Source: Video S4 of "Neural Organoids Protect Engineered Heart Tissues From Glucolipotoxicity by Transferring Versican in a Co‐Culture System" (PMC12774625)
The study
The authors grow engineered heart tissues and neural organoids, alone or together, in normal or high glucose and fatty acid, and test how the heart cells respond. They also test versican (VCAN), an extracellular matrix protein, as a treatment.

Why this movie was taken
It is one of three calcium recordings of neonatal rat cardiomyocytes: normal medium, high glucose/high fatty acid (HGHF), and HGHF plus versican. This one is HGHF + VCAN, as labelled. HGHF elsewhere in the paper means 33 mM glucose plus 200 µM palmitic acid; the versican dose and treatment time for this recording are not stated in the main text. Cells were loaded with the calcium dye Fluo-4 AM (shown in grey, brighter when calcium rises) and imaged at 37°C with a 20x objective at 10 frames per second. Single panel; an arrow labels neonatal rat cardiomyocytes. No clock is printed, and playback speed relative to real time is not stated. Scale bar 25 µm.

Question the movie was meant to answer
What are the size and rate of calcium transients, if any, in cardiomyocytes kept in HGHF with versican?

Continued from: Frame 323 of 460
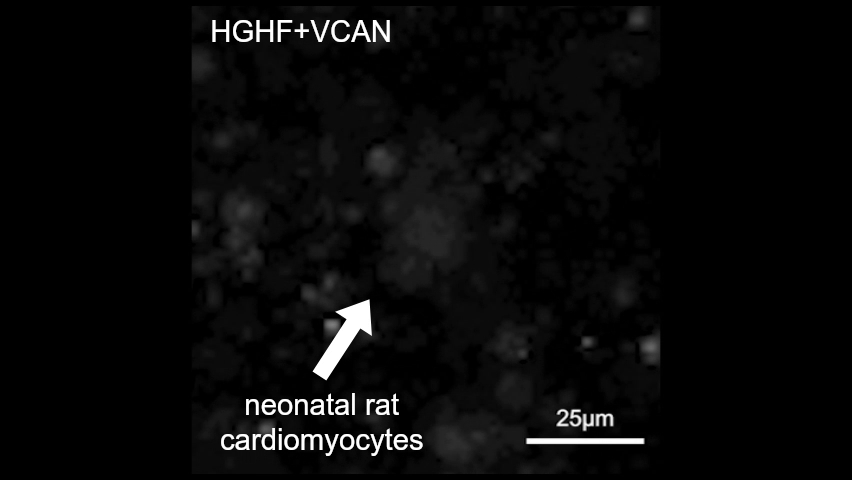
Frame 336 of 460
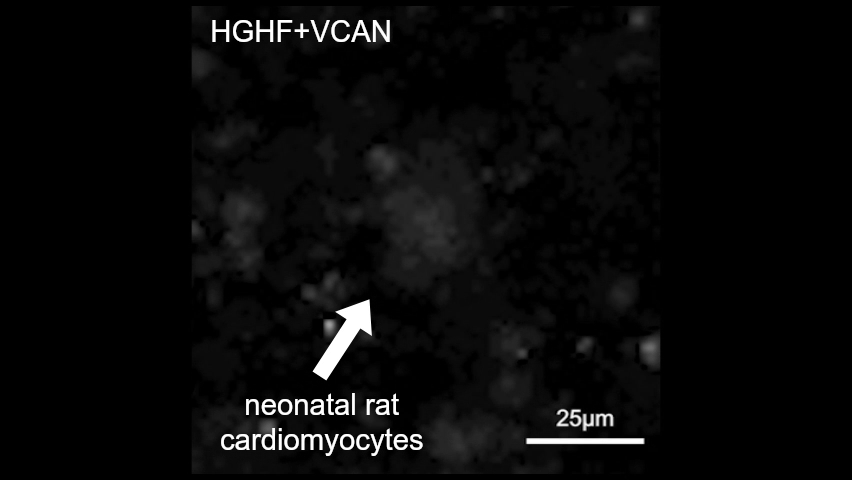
The cardiomyocyte fires its ninth calcium transient on schedule and has cleared most of that calcium by the end of the stretch. Fluo-4 jumps across the whole cell body two frames after the last note in a single image, which is shown for three frames, then falls with each new image, with about a fifth of the rise left at the end. Eight intervals since the first peak now average about 37 frames, or 13.5 distinct images, with none missed, so pacing and store refilling stay steady under HGHF with versican, and the delay I was watching for did not occur.

If each distinct image is one acquisition at 10 per second, the rhythm is still near 44 per minute and the main decay about half a second.

The spots on either side are again drawn inward by more than 1 µm just after the calcium peak, so the cell's release is still followed by contraction. The patch toward the scale bar rises and fades in step while the compact spots do not brighten, again fitting a coupled neighbour.

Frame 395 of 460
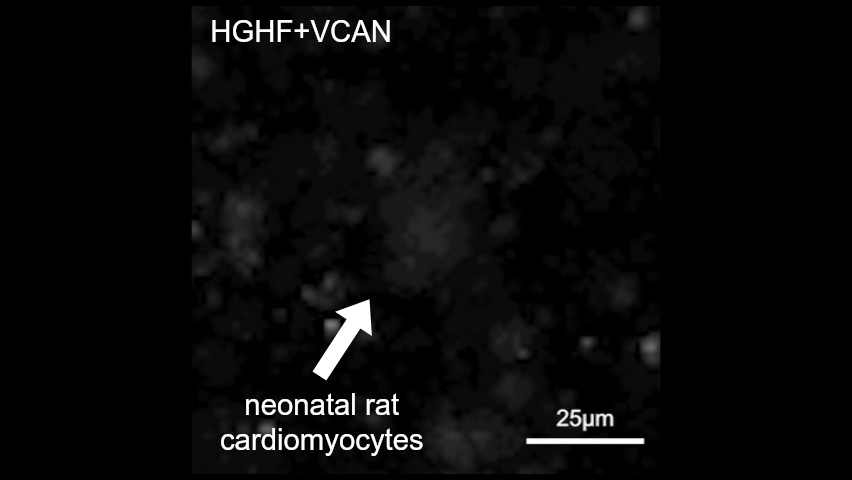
The cardiomyocyte finishes clearing its ninth beat, rests, fires a tenth calcium transient and recovers to rest again. Fluo-4 sinks slightly to a low level, rises across the whole cell body and its thin margins in two successive images, peaking 27 frames into the stretch, loses most of that rise within the next dozen frames, then only creeps down. The peak comes 38 frames, or 14 distinct images, after the ninth, so the rhythm of roughly 37 frames continues.

The cell returns to a similar faint glow before and after this beat, which suggests that SERCA and sodium–calcium exchange remove about as much calcium per cycle as release and entry supply. No extra rise occurs during either rest.

The flanking spots are pulled inward and let go once, with this transient, and lie still during both rests, so contraction stays tied to calcium release. The patch toward the scale bar brightens, broadens and fades with the cell while the compact spots do not brighten, so the shared rhythm persists. An eleventh upstroke is due within about five frames.

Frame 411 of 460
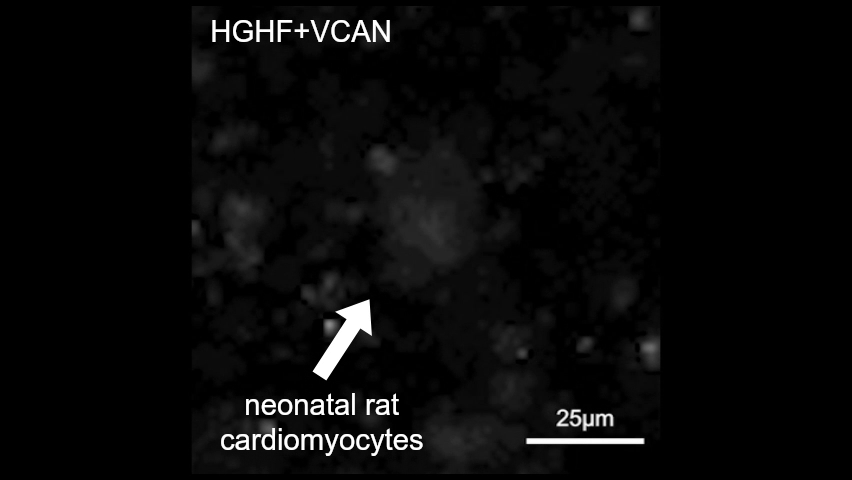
The cardiomyocyte fires its eleventh calcium transient on schedule and clears most of it by the end of the stretch. Fluo-4 edges up one frame in, jumps across the whole cell body and thin margins three frames later, then falls with each new image to about a fifth of the rise above its pre-beat glow. Ten intervals since the first peak still average about 37 frames, so a stable pacemaker and repeated store refilling persist in HGHF with versican.

The signal is already lower in the image after the brightest one, with no plateau. Removal by SERCA and sodium–calcium exchange therefore overtakes release and entry soon after the upstroke. The flanking spots are pulled inward by about 1.2 µm just after the peak, so contraction is still strong after eleven beats.

The patch toward the scale bar rises and fades with the cell. At the brightest moment, faint signal also reaches from the cell's near edge toward that patch, as in earlier beats, so a thin contact between coupled cells is possible, though spreading light could produce the same glow.

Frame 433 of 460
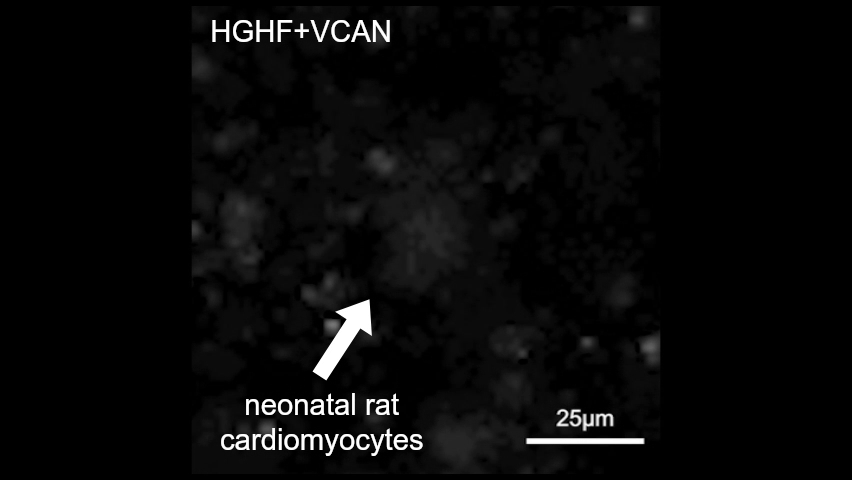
The cardiomyocyte finishes clearing its eleventh beat and rests, with no extra release before the next beat is due. Fluo-4 over the cell body dims slightly, mostly early in the stretch and most clearly at the centre and upper edge, then stays low and nearly flat. SERCA and sodium–calcium exchange have therefore probably brought calcium back to where removal balances leak and entry. The quiet interval gives no sign of a large spontaneous store release, even after eleven beats, though sparks would be lost at this brightness. The flanking spots are back in place too, so the culture is mechanically at rest.

The patch toward the scale bar also stays at its weak residual glow, so the presumed neighbour rests at the same time. A faint haze remains between the two while both are low, so part of it is background; but it is dimmer than at the beat, so a thin contact is neither shown nor excluded.

Some 34 frames have passed since the eleventh peak, so a steady rhythm would bring the twelfth within about five frames.

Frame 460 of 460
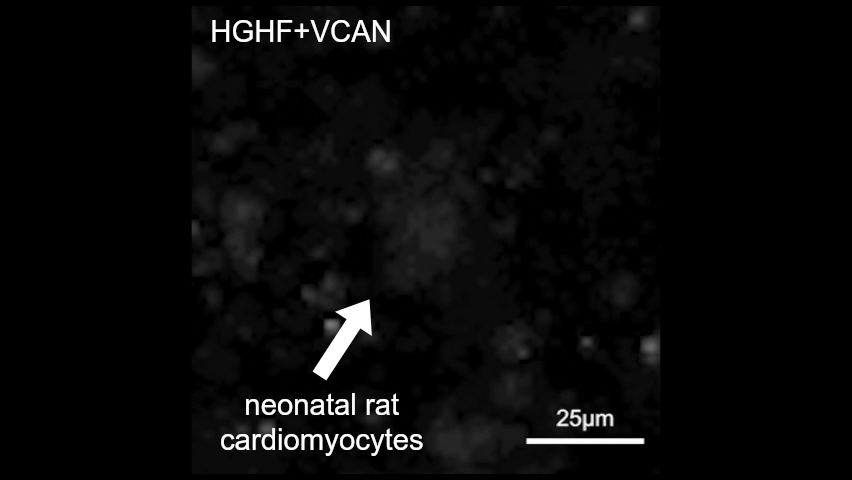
The cardiomyocyte fires its twelfth calcium transient on schedule, the culture contracts once more, and both recover as the recording ends. Fluo-4 jumps across the whole cell body and thin margins two frames after the last note, loses most of its rise over the next ten or so, then creeps down to rest. SERCA and sodium–calcium exchange therefore still clear each release promptly, with no visible early re-excitation.

Eleven intervals since the first peak average about 37 frames, or 13.5 distinct images, with none missed. That is about 45 beats per minute if each distinct image is one acquisition at 10 per second. Peak Fluo-4 is about a tenth lower than at the first beat, but the resting glow and the compact spots have faded by a similar amount, so bleaching explains it better than weakening release; peak-to-rest brightness is still about 2.1.

The patch toward the scale bar brightens, broadens and fades with the cell again, best explained by a coupled neighbour. Whether versican preserves this cycling can be judged only against the HGHF-only and normal-medium recordings.

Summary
The arrowed neonatal rat cardiomyocyte repeats a calcium cycle, and the culture contracts with each beat. From other work, an action potential opens L-type channels, the entering calcium triggers ryanodine receptors to empty part of the sarcoplasmic reticulum, calcium on troponin lets myofilaments shorten, and SERCA and the sodium–calcium exchanger then clear it; the movie shows the Fluo-4 signal and the movement. The cell starts by finishing a beat that began before the recording. It then fires twelve cell-wide transients, peaking at frames 27, 66, 102, 140, 176, 215, 251, 290, 325, 363, 399 and 435. Each rises in one or two distinct images, loses about 90% of its rise in six, and leaves a low, nearly flat rest. Spots on either side are drawn inward by up to about 1.3 µm one or two images after each peak, then return. The file's 460 frames hold only 167 distinct images; if each is one acquisition at 10 per second, the recording lasts about 17 s, the interval is about 1.35 s and the main decay about 0.6 s. A neighbouring patch cycles in step, probably a coupled cardiomyocyte.

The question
Transients clearly occur in HGHF with versican: compare the high Fluo-4 at frame 215 with the resting levels at frames 99, 323 and 460. The rhythm is steady at 13–14 distinct images per beat, about 45 per minute on the assumption above. Displayed Fluo-4 at the cell centre rises to about 2.2 times rest; both peak and rest fade by about a tenth over the movie, as bleaching would do. Counted the same way, the normal-medium recording gives about 50 beats per minute with a peak about 1.9 times rest, and the HGHF-only recording about 61 per minute and 1.7 times. The cell with versican therefore beats slowest and has the largest relative rise. This is one field per condition, with uncalibrated dye and unknown display settings, so it fits a benefit of versican on transient size but cannot establish one.

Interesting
1. The patch toward the scale bar rises and falls with the arrowed cell, while the compact spots do not brighten. It could be a cardiomyocyte coupled through gap junctions, or following the same pacemaker. I am confident of the synchrony and fairly confident that the patch is its own source, because the rise is weakest in the gap and grows again at the patch; an out-of-focus layer remains possible. Faster confocal imaging, connexin-43 staining and a gap-junction blocker would test coupling.

2. Calcium release is followed by movement at every beat: flanking spots are tugged inward just after each Fluo-4 peak, while the printed labels stay still. Excitation–contraction coupling therefore works in this culture in HGHF with versican. Confidence is high for the movement, but low for which cell pulls, since unseen neighbours may contribute. Traction force imaging with simultaneous calcium imaging would settle it.

3. The cell spends about 60% of each cycle near rest, against under 40% for the main cells in the normal-medium and HGHF-only recordings, and shows no missed beat or secondary rise. Removal finishes well before the next beat, so pacing, rather than clearance, may set the rate, and large diastolic releases from leaky ryanodine receptors seem infrequent. In other work, high glucose with palmitate raised spark frequency and reduced transients in neonatal rat myocytes (PMC7884338). Confidence is moderate, as sparks would be lost here; line-scan spark imaging, caffeine-induced release and pacing at rising rates would test leak and reserve.

